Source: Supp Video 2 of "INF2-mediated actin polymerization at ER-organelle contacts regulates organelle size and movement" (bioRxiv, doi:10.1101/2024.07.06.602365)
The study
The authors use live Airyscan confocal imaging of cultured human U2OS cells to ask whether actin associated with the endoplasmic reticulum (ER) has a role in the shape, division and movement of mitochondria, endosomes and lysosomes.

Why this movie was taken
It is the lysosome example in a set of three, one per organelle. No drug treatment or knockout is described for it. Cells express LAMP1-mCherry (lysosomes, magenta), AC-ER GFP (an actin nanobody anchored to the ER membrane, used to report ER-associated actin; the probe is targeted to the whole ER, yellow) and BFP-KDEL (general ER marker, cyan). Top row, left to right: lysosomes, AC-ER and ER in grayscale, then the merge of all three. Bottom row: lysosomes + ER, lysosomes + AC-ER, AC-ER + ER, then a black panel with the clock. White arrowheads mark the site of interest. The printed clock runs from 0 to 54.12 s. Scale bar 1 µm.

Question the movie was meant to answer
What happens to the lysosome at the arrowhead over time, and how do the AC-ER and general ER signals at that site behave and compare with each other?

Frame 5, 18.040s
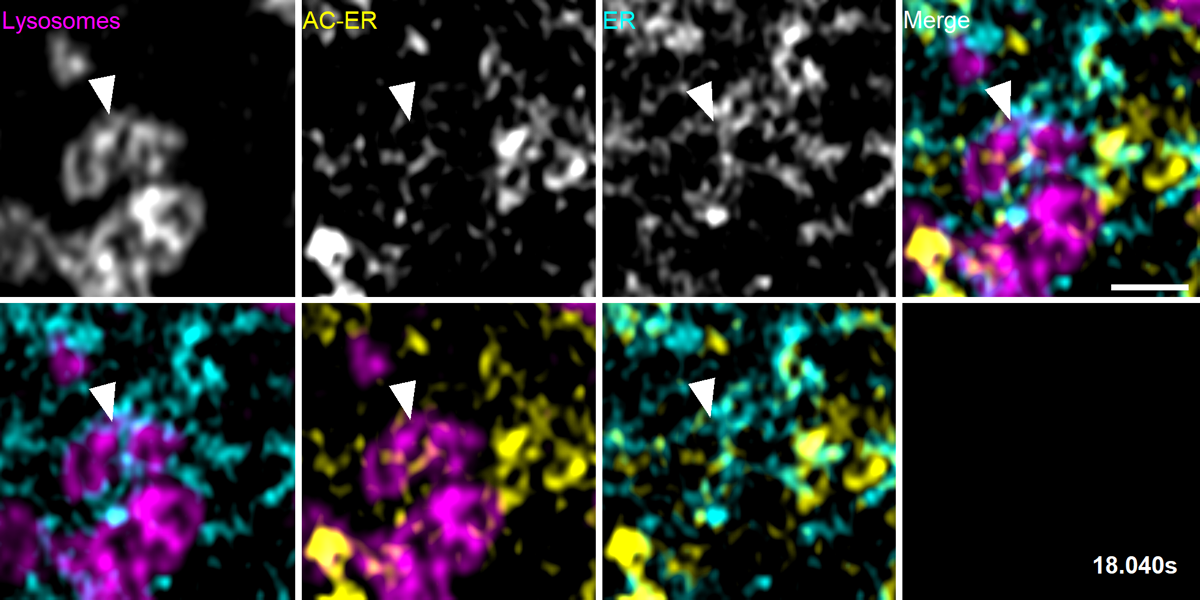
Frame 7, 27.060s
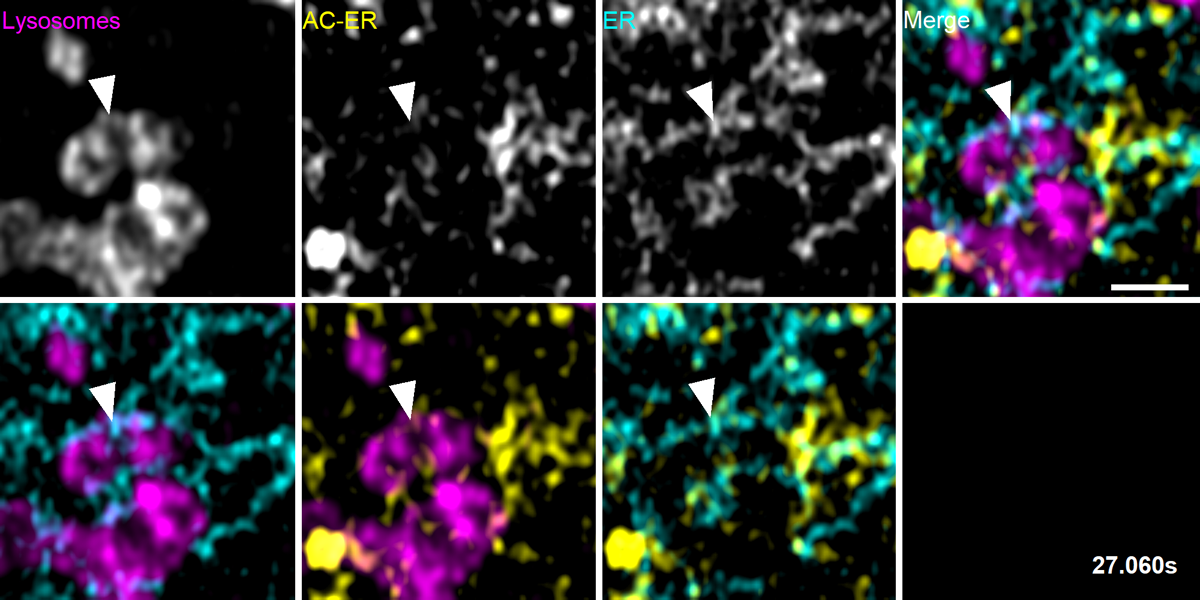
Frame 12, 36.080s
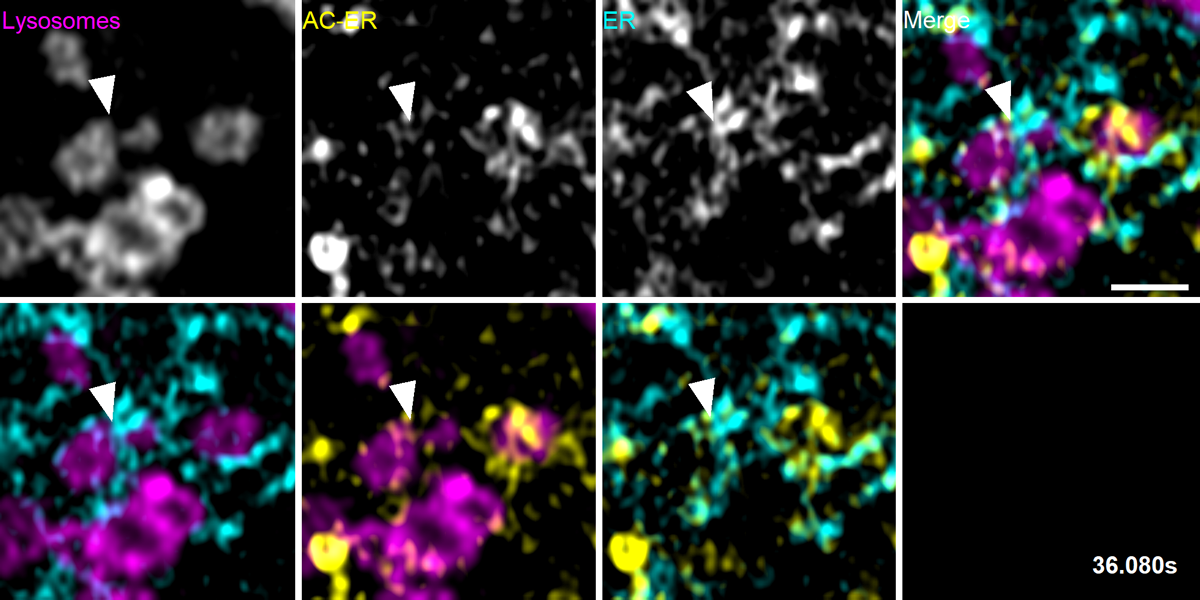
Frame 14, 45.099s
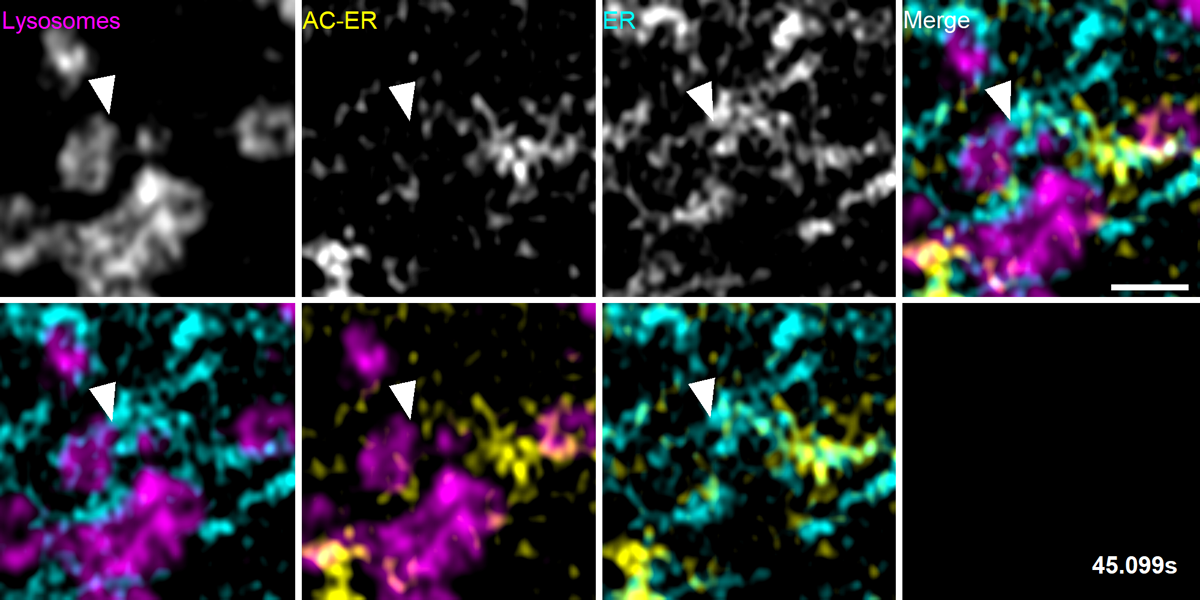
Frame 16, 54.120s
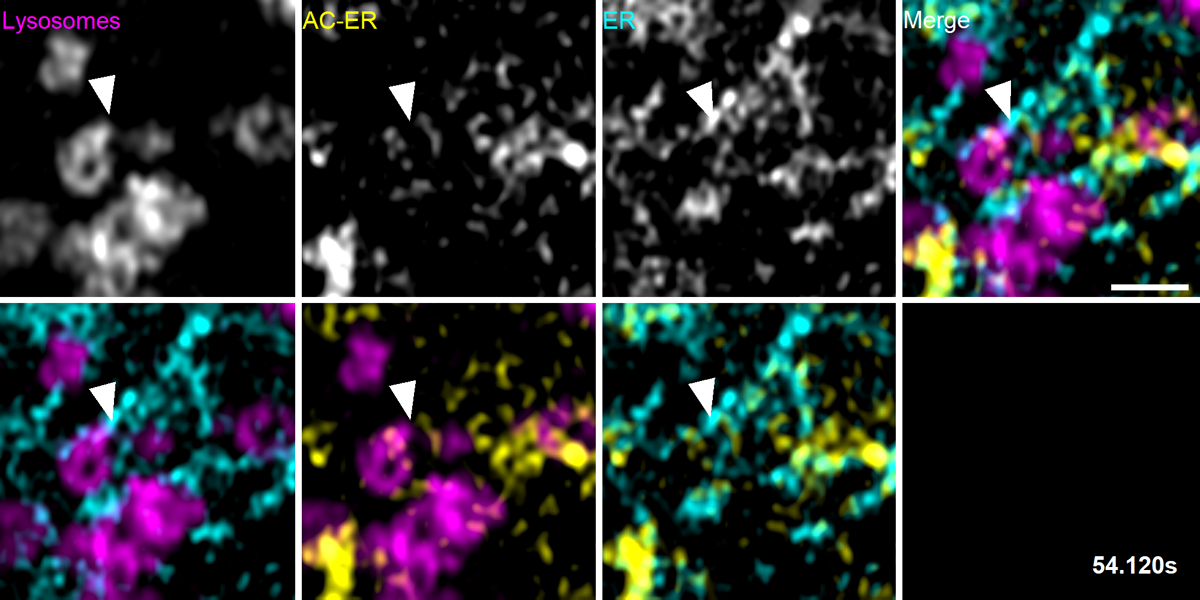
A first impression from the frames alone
A small LAMP1 body is left behind between the two main separation products. Seen: when the lobes are first apart (36 s), a compact LAMP1 body much smaller than either lobe sits near the former upper junction. It stays there to 54 s, with at most a faint LAMP1 extension toward the left body around 49.6 s. Inference: the lobed lysosome may have been cut at two places, or a stretched bridge may have broken and retracted into a fragment, giving three products from one event. It lies where ER is dense, so it may be held there by an ER contact. Alternatives are a small separate lysosome previously hidden in the right lobe, or the right lobe itself shrunken or tilted while an unrelated lysosome arrived. Background and scission models usually describe two products.

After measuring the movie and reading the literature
Small lysosome piece remains after a lysosome separates
In the one lysosome separation filmed, a third, much smaller LAMP1-positive piece sits in the gap in all five images after the parting, but the film cannot show whether it was cut off, is a leftover neck, or was a small neighbouring lysosome all along.

What cannot be tested comes first. This is one event, in one plane, with five distinct frames after separation. There is no z-stack or lumen dye, and the small body appears within one unrecorded 4.5 s step. Its origin is therefore open.

The body itself is real. It is present in 5 of 5 frames from 36 to 54 s, well above background, with about a quarter to a third of the left body's area. Frames 9-11 only repeat frame 8, so it is first resolved in frame 12. 

It was described as almost isolated. A faint LAMP1 link to the left body lies above grey 20 in four of five frames. However, the same measurement links the left body to the lower cluster at similar levels in two frames, and the small body to the lower cluster in one. Only the contact in frame 12 (40) exceeds every control. The bridge is thus weak evidence for a membrane tether.

Total LAMP1 of the upper group is conserved across the separation when the small body is counted (718 +/- 13k, then 705k and 723k). That argues mildly against its arrival from another plane, but does not distinguish neck membrane from a small lysosome already lying against the lobe. The departed body is as large as the original right lobe, which favours the neighbour. Worse for any parentage claim, the right lobe was joined to the lower cluster in several earlier frames about as strongly as to the left lobe. 

An ER tether is not supported: local ER falls from exceptional to ordinary by 54 s while the body stays, and AC-ER is never unusual.

The paper prints the body in Fig 1A and Supp Fig 1B without outlining it, and passages read do not discuss it. Its Methods count splitting into 'two or more' organelles and require 30 s apart; this clip shows 18 s. The authors' endosome example has two cut sites and three outlined daughters; their mitochondrial example leaves no third body. Small LAMP1 buds and failed budding are described in neurons (PMC8302662).

Conclusion: a real, unremarked small piece. I weakly prefer a leftover neck or bud (45%) over a small neighbour (28%), exchange or plane effects (15%) and a true second cut (12%); all four are inference. What remains new is a caveat about this one example: two outlined daughters do not account for all the LAMP1 at the site. Photoconverting LAMP1 on one lobe with fast z-stacks would decide it.

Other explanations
A. Small lysosome already touching or hidden beside the right lobe (about 28%). For: departed body 0.58-0.60 µm2 equals the right lobe 0.56-0.59 µm2, so no area is obviously missing; total area rises after separation; small LAMP1 bodies are common (24-25% of thresholded objects in movie 5 are 0.10-0.25 µm2; 3% of these in the control panel and 27% in the INF2-Cyto panel lie within 1.2 µm of a large object). Intensity conservation cannot exclude it.
B. Right lobe or parts of it exchanged with the lower cluster, or a plane change (about 15%). For: before separation the right lobe was joined to the lower cluster at threshold 75, 19, 66, 77, 28, 77, 122 in frames 2-8, about as strongly in several frames as to the left lobe (101, 75, 73, 85, 60, 82, 80), so neither one-lysosome status nor a left-right parent is proven. Against: lower cluster shows no lasting gain.
C. True third product from two cuts (about 12%). For: most separate at 40.6 s (joins only at 9). Against: no evidence for two cuts; only 18 s follow, short of the authors' 30 s rule.
ER tether holding the piece: not supported; local ER falls to ordinary by 54 s while the body stays.

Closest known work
Nearest: source preprint PMC11245118 (read by DOI): same event printed, definition allows more than two products, three-piece endosome case drawn. Left as new: only that this lysosome example also has an unoutlined small piece.
PMC8302662 (opened): LAMP1-GFP in neurons, every 1 s; small immature or mature lysosomes bud from larger ones; ER-tubule loss gives failed budding and retracting tubules. Differs: no small body between two large products in the passages read.
PMC8610251 (opened): lysosome fission may proceed by vesiculation, tubulation and splitting; kiss-and-run described. Differs: no such event in passages read.
PMC9274145 (opened): ER and actin at an endosome bud neck define fission of a bud. Differs: Rab7 endosomes.
PMC12459091 (opened): lysosomal tubules resolve into vesicles, but lack lysosomal membrane markers.
PMC5412567 (not opened, abstract): ER contact promotes endosomal tubule fission.

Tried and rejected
Artefacts: duplicates in frames 9-11; no bleaching trend (LAMP1 mean 34.6-38.2); body not saturated. 
Tether specificity: control between left body and lower cluster gave similar values, so my earlier tether reading was lowered from 60% to 45%. A first version of this test failed for S-L in frame 12 and L-R in frame 2 because a seed fell in a blocked area; a check replaces it. A halo test in a check found more faint signal in the gap than around other edges in frames 14-16 (0.17-0.40 against 0.10-0.14) but less in 12-13 (0.014 against 0.05-0.09).
Lobe budget: right lobe 323-324k before; 269-279k alone, 331-354k with the piece (frames 13, 12); inconclusive. Watershed failed to split the two lobes in frames 1-3, 5, 8.
Movie 5: main frames resampled to its pixel size still show the small body, but before separation (frame 8) the group is one object with the lower cluster, so an automatic event count fails its own positive control; not run. 
Positive control for finding a middle piece: endosome movie, found in frames 14, 15, 17-20; in frame 16 it merges with an arrowhead.

